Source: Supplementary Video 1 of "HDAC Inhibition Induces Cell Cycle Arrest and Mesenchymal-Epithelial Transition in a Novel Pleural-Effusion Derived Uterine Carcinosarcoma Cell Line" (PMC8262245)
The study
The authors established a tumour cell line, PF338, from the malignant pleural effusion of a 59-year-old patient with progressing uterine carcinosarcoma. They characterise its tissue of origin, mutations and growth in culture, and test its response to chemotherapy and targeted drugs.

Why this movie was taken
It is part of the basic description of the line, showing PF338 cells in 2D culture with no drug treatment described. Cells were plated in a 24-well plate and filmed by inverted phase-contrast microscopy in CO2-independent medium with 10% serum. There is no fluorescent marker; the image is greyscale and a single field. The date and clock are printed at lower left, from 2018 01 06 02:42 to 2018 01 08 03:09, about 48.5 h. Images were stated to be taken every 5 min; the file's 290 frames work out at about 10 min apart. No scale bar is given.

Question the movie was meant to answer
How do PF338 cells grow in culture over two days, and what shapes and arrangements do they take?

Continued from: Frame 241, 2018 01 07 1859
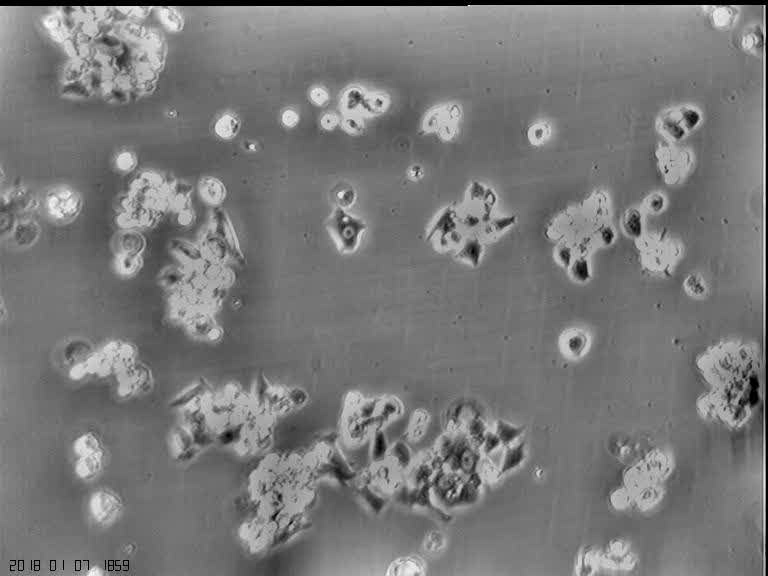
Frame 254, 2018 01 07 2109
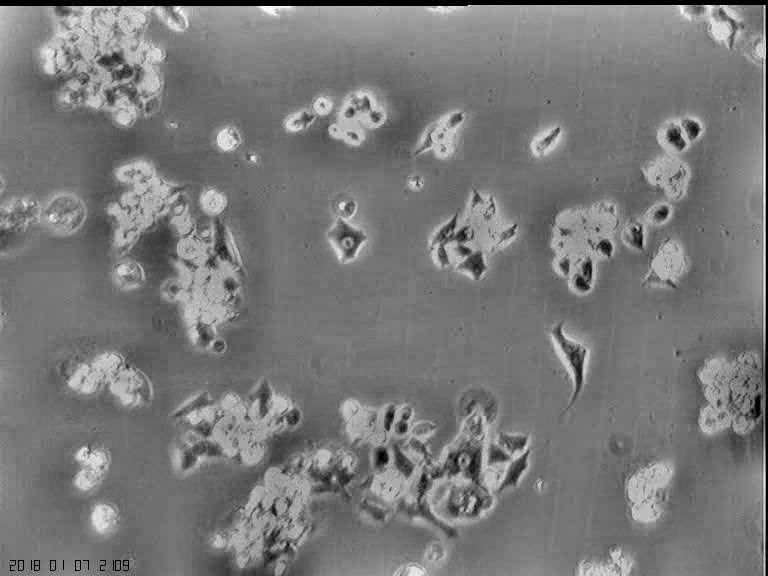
PF338 cells now give a clear example of single-cell spreading: the lone round cell right of centre stays round until about 1939, turns angular by 1959 and is a long, tapered spindle by 2029, without dividing. No neighbour was involved, so a mesenchymal-like shape does not need cell-cell contact. The fast change after a long wait probably reflects adhesions crossing a threshold, then actin protrusion and tail tension. Others follow more modestly: the round single cell and the small group above the central star become elongated, as does one rounded upper daughter.

Two divisions are completed. The bridge cell between the large lower group and its small neighbour forms two bodies that are distinct by 1929 and flatten as separate angular cells by about 2029. On the central star, the two new bodies spread and separate by 1959.

Cohesion still operates alongside. Another upper round cell joins its neighbouring group by 1919, the left-hand cluster captures a round cell by about 2029, and the lower-left cluster spreads broad, angular cells along its base while staying intact. The granular body near the right-hand groups is gone by 1919, so it had not firmly settled. A left-edge round cell swells from about 1939 and has lost its brightness by 2109, which suggests death by swelling, though defocus is not excluded.

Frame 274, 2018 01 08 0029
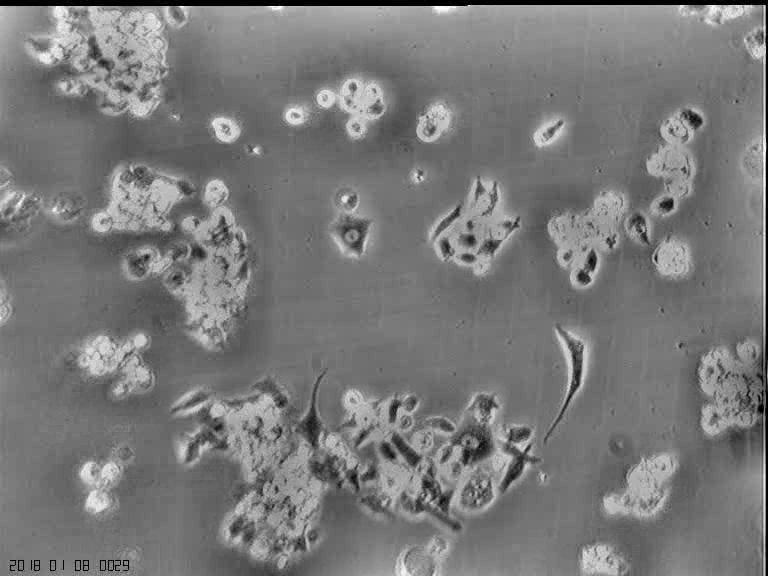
PF338 clusters are linking into a much larger sheet-like aggregate: the lower-left cluster meets the lower-central one by about 2219, and their gap is filled with packed cells by 0029. With the arm to the large lower group still in place, the three groups appear connected. Cohesion probably dominates inside, while edge cells still seek substrate. At the junction, a dark cell puts out a process first seen as a stub at 2139, long by 2319 and still held at 0029, suggesting sustained actin-driven protrusion with an anchored tip. The lone spindle also stays stretched, its tail now near the aggregate, so its polarity is stable for hours.

Growth and death both show. The widest, star-shaped edge cell of the central group lets go and rounds at 2309, shows two dark-centred bodies by 2339 and is two cells by 2359, still attached. The swollen left-edge cell collapses at about 2119 into a dim, granular remnant that does not recover, which supports death.

Elsewhere tension wins. The broad upper-left mass separates into two lobes, although its lower lobe gains a formerly single cell. A tailed upper group and a right-hand group lose their points and round up. Two lower-right clusters touch around 2319 but part by 2359.

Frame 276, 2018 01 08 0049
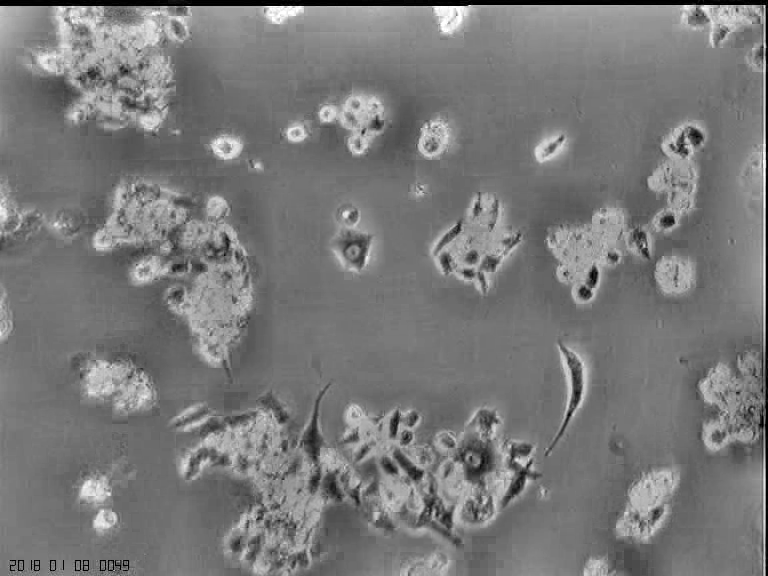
PF338 cohesion is recovering at the upper left: the two lobes that had separated are touching again by 0049. Cells at the top of the lower lobe first enlarge toward the gap, then fill it with packed, bright bodies. Protruding edge cells probably made the first contact, with cell-cell adhesion then holding it; the earlier separation was therefore temporary, though this junction is too new to call stable.

The same lower lobe is also reaching for substrate. A small point at its far tip lengthens into a thin, dark process toward the large aggregate, without touching it, so one group can fuse at one end while an actin-driven protrusion explores at the other. Nearby, the left-hand cluster draws its two lobes and a protruding round cell into one compact mass, as expected if contractile tension outweighs grip. Below it, one of a bunch of round cells now sits apart from its partners. The lone spindle and the aggregate's long process persist. I see no certain division.

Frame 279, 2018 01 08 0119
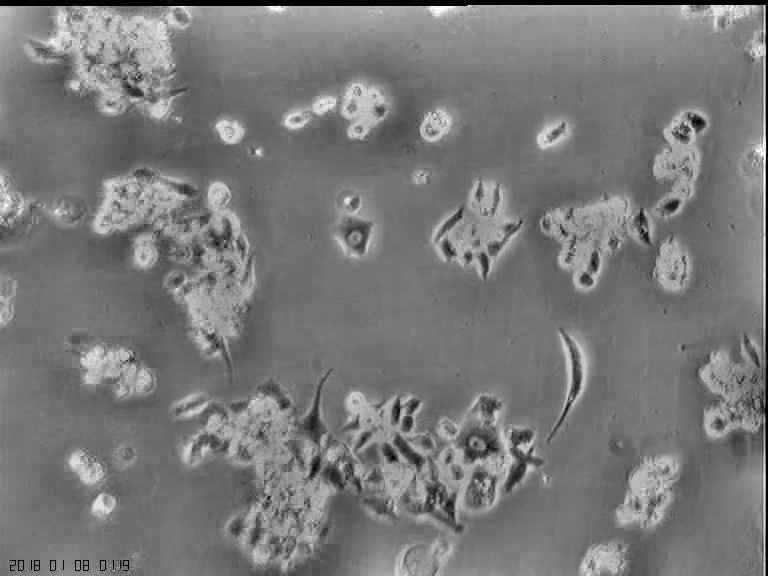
PF338 edge cells are now probing for substrate around several groups at once, while the cells behind them stay packed. By 0119 the top-left cluster has dark, pointed cells at its left and lower-right margins, the far-right cluster puts out a dark spike, and the small round group beneath the right-hand groups elongates and gains points. Their cohesive interiors persist, so this probably reflects integrin-based grip and actin protrusion by cells with free edges rather than clusters breaking up.

The recovered upper-left junction is still being rearranged. Around 0059 dark cells and gaps show within it, then its cells look closer-packed by 0119; contact seems to survive, but not yet firmly. A bright cell beside it rounds up and appears to part from the bridge. The lower lobe keeps its thin process, and darker cells now flank its base.

Near the upper group, one round cell leaves the margin, and it and its neighbour elongate almost end to end, though contact is uncertain. I see no certain division.

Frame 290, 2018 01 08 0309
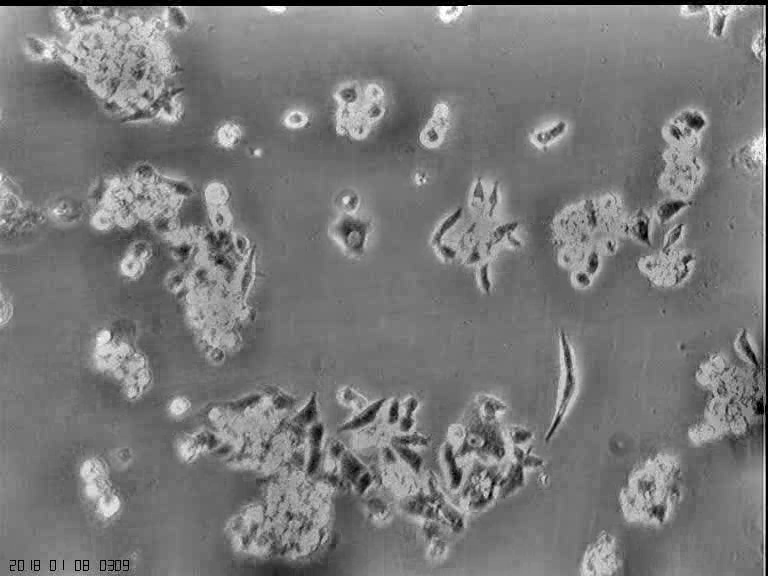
PF338 cells give up two long protrusions at almost the same time: between 0139 and 0159 the aggregate's process and the facing upper-left lobe's process both withdraw without having met. The aggregate's process collapses mostly within ten minutes after hours of persistence, suggesting tip adhesions let go under tension; the near coincidence may be chance or a shared disturbance. The aggregate cell grows back a short point, while a rounded cell caps the lobe.

Cohesion continues elsewhere. The upper group captures the nearer of its two neighbours by 0239, dark, pointed cells appear to link the right-hand groups by 0309, and two lower-left bunches form a chain. Beside the aggregate, an oval cell rounds up alone. The compact unit above the central star becomes lobed again from about 0139; it already held several cells before it drew together, so this is re-opening rather than division.

Over two days, PF338 grew by repeated division, while capture and fusion built packed clusters: cells covered about 13% of the tracked area of dish at the start and about 32% at the end, in fewer but larger groups. Death was seen in a few cells at most. Cells switched between rounded, angular and spindle forms; the lone spindle is still stretched, so its polarity does not require neighbours.

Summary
PF338 cells balance grip on the dish against cohesion with neighbours, while dividing repeatedly. At 0242 on 6 January the culture was sparse: rounded singles, pairs and small clusters, with few flattened cells. Spreading began within the first hour, and one upper round cell probably divided by 0413. A spindle then divided clearly from 0659 to 0759, the central pair at about 1040 and 1145, and two upper cells at about 1343 and 1423. The next generation followed: a central daughter at about 2243, and all four upper daughters between about 0103 and 0217 on 7 January. Later edge cells rounded, split and re-spread in place, for example at 1659 on 7 January and 2339 that night. Daughters often stayed in contact, so groups grew by division as well as by capture and fusion. Contacts were provisional: the lower-left junction broke at 0657 on 7 January, re-formed, and held from 1339. By 0029 on 8 January several lower groups appeared connected in one large aggregate. A lone cell near centre and one at the left edge probably died. The pattern is consistent with integrin-based traction competing with actomyosin tension carried across cell-cell adhesions, but no molecule was imaged.

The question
PF338 grows mainly as cohesive, irregular clusters that enlarge by division, capture and fusion, with open substrate still remaining at 0309 on 8 January. Cells covered about 13% of the tracked area of dish at first and about 32% at the end, while separate objects fell from about 28 to 20. Spreading contributes to that rise, so it is not a cell count. Rounded, angular and spindle-shaped cells coexist and interconvert; packed groups carry flattened or pointed edge cells, the central group becomes star-like (0809 on 7 January), and a lone cell becomes a long spindle (round at 1859, stretched at 0309). In families that can be followed, cells divided again after roughly 10 to 12 hours, but packed clusters hide other divisions, so no doubling time for the line follows.

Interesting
1. Related cells divided close together: about 40 minutes apart in the upper pair, about 60 to 70 in the central pair, and within about 75 minutes across all four upper daughters. Yet the lone cell right of centre was never seen to divide in two days. This suggests inherited cycle timing and a mix of fast- and non-cycling cells. The second-generation divisions are certain; the first upper division is probable. Lineage tracking with a FUCCI reporter, compared with random neighbours, would test this.

2. Rounding had three outcomes. Mitotic cells split and usually re-spread within about an hour or two; the lone cell near centre turned dim and granular, probably dying; its neighbour stayed round from about 1823 on 6 January to 0707 on 7 January, then spread. Reversible rounding could help an effusion-derived line shed and reattach. Outcomes are clear, causes are not. Live paxillin, histone and membrane-integrity reporters, with a bicarbonate/CO2-buffered control, would separate mitosis, adhesion loss, death and medium effects.

3. Spindle forms arose both alone and at cluster edges, while interiors stayed packed. This could reflect a hybrid epithelial-mesenchymal state, or simply free substrate. The pattern is clear, the state is speculative. Staining E-cadherin and vimentin after tracking, and perturbing E-cadherin or myosin II, would discriminate.

